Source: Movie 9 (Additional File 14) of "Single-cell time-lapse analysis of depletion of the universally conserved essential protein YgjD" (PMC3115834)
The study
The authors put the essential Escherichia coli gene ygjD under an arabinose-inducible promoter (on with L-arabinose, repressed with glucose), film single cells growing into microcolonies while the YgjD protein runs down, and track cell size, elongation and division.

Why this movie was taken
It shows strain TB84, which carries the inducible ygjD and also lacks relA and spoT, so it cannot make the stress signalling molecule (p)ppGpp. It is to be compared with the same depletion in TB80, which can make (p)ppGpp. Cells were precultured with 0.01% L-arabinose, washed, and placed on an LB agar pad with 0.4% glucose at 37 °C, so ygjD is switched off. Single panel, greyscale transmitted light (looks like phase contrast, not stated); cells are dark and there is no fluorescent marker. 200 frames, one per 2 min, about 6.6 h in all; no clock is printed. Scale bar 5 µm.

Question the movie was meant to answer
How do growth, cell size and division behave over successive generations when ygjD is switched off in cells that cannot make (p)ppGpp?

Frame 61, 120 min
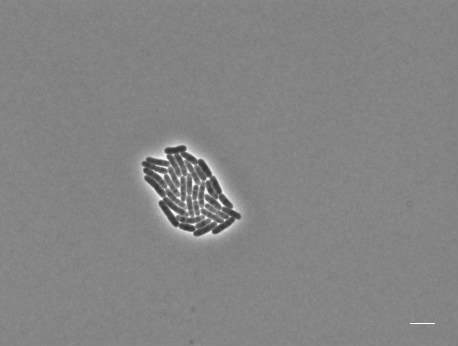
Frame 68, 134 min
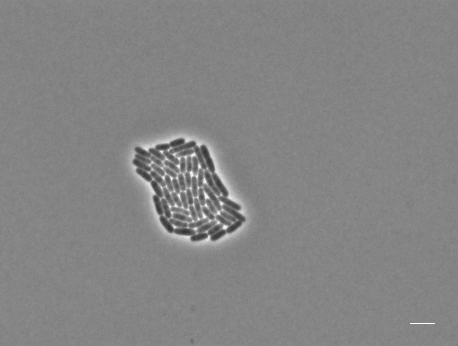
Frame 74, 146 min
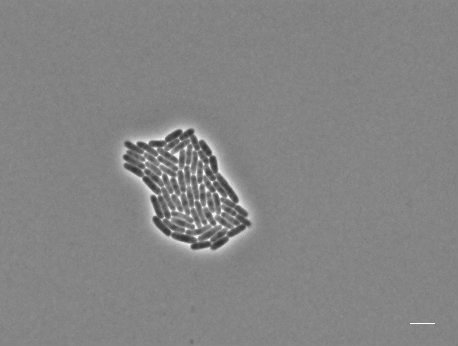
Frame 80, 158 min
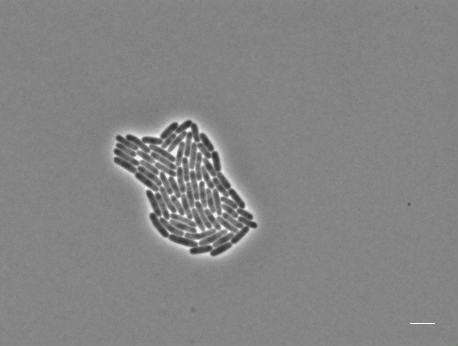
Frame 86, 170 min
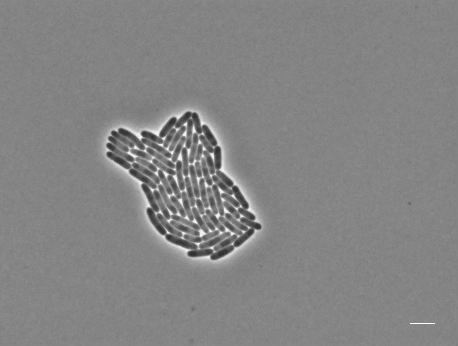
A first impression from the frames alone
Colony growth looks linear, not exponential, from about 120 to 160 min, then its absolute rate falls about five- to six-fold: dilution alone does not fit. Chaining the rough area gains in the notes, with area at 120 min set to 1, gives about 1.38 at 134, 1.77 at 146, 2.14 at 158, 2.46 at 170, 2.74 at 182, 3.4 at 216, 4.3 at 288 and 5.0 at 398 min. The absolute increment stays near 0.03 per min from 120 to 158 min, then falls to about 0.005 per min at the end. Inference: if growth were proportional to a stable pool that is only shared out (YgjD or already modified tRNA), the colony should keep growing linearly without limit. The early linear stretch fits that. The later fall needs something more: active loss of the pool with an apparent half-life of very roughly 90 min, or growth depending on the pool much more steeply than in proportion. From 182 to 398 min the specific growth rate drops about eight-fold while area rises only about 1.8-fold. The notes' 'dilution has nearly stalled' reading therefore hides a second process, such as YgjD turnover, loss of t6A-modified tRNA or damage to the translation machinery.

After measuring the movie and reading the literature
Without ppGpp, depleted colony growth keeps fading
When an essential tRNA-modifying enzyme was switched off, the one filmed colony unable to make the alarm molecule (p)ppGpp lost about four fifths of its growth per minute after a peak, more than simple sharing-out of a fixed stock would give, while the one filmed colony able to make it stayed near a constant rate by area; the cause is untested.

Not testable here: replicates, undepleted TB84, YgjD or t6A levels, translation rate. The claims rest on one TB84 and one TB80 depletion colony.

Cells running out of a long-lived factor that is only shared among descendants should, if growth is proportional to it, add constant biomass per minute. The first reader said this (p)ppGpp-less colony looks linear for a while, then falls away.

The pixels agree (1 of 1 movies). Area rises 4.97-fold from 120 to 398 min. Absolute growth peaks near 155 px/min at 130-150 min and ends near 28, about 5.5-fold lower. The linear stretch is really a broad maximum. Thresholds that fill the colony agree. Cells widen, so the volume rate falls by an uncertain 3.4- to 5-fold (lower figure a hand estimate). Growth is nearly equal at rim and centre, which speaks against a starved interior or a stopped subset. MG1655 grew on without slowing to a larger area by 160 min, and a chloramphenicol colony was still speeding up at six hours, but on other pads.

The same depletion in TB80, which makes (p)ppGpp, gives 48-66 px/min from 90 to 298 min. Its specific rate falls about inversely with area (slope -0.9 to -1.1), as dilution predicts; TB84's slope steepens to about -4. A fixed pool fails for TB84. Pool decay (half-life 85 min) and a steep threshold (Hill 3.5) fit equally well.

Several results cut against a simple story. TB84's decline slows after 300 min, which suits a threshold better than constant decay. TB80 fits very slow decay slightly better than none, and by a noisy second width measure its volume rate falls 1.7-fold. Its constancy therefore holds by area and mask width only.

The reader is right that linear dilution is insufficient for TB84. YgjD turnover or t6A loss is a weaker choice, because TB80 should suffer it too; this is inference. DNA dilution is a serious rival or contributor: depleted TB84 cells contain little DNA and replication-arrested E. coli grow sub-exponentially, although there growth tended to a plateau and (p)ppGpp mattered little. Threshold responses are ordinary for essential proteins.

The paper plots slowing elongation to generation 6 and cell number to about 240 min and names dilution and degradation. I found no absolute-growth curve there or in a limited search. What is left as new is a one-against-one contrast, worth repeating.

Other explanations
1) Steep threshold response to dilution, 0.35: common for essential proteins, fits TB84 as well as decay, and the slope levelling near -4 suits it. Against: same protein gives slope about -1 in TB80, unless (p)ppGpp changes steepness.
2) DNA limitation, 0.3 (may act with others). For: Fig. S8C shows long TB84 cells with little DNA; replication-arrested E. coli move toward constant absolute growth; onset is near division arrest (Fig. S6). Against: that approaches a plateau, not a multi-fold fall, and removing (p)ppGpp made little difference there.
3) Intrinsic YgjD or t6A decay, 0.15. For: good TB84 fit; the text says YgjD is degraded; TB80 by gap-spacing width also declines, 182 min. Against: TB80 by area and mask width shows almost none.
4) Nutrient, oxygen or pad ageing, 0.15. Against: MG1655 keeps 0.035/min to 27,000 px at 160 min, and the chloramphenicol colony's specific rate is still rising at about 20,000 px and 360 min; TB84 slows below 8,000 px; centre grows like the rim. Not excluded: other pads and strains, no fast-growing control beyond about 170 min, and ppGpp0 cells are auxotrophic (established knowledge).
5) A stopped subset as sole cause, 0.05: local growth is uniform.
6) Segmentation, focus or width artefact, <0.05 for the fall itself; width does change its size.
Probabilities overlap, since causes can combine.

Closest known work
Nearest opened: PMC11666246 (passages read): same readout (dA/dt against area); replication-arrested E. coli converge toward linear growth, ppGpp0 little different. Differs: DNA is limiting and the passages read describe a plateau, not a later multi-fold fall.
PMC11383435 (passages read; abstract of later version PMC13004021 seen): knockout-depletion in Acinetobacter; protein falls by dilution, growth is roughly constant, then stops at a threshold. Same dilution logic and steepness; no (p)ppGpp comparison.
PMC3115834 (opened): same movies; slower elongation in both strains, no absolute-growth curve.
PMC4330362 (passages read): E. coli t6A enzyme biochemistry; no depletion growth kinetics found there.
PMC12472773 and PMC9973329: search abstracts only (TsaD depletion in S. aureus; stringent response review).
Left as new: only the absolute-growth contrast in one YgjD-depleted colony with and one without (p)ppGpp.

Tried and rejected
Cell-only dark area (interior brightness shifts with packing), so filled area was used. Saturating fixed-pool and delayed time-decay fits were worse for TB84 (rms 0.20 and 0.024). Gap-spacing width was noisy, especially in TB80, but it speaks against a constant TB80 volume rate. Cell counts by local threshold merged neighbours and were not used. TB80 on arabinose not used beyond about 120 min because fill failed. Cubic width fits unreliable at the last frames. Edge-fed growth and a stopped subset were tested by flow tracking and not supported.

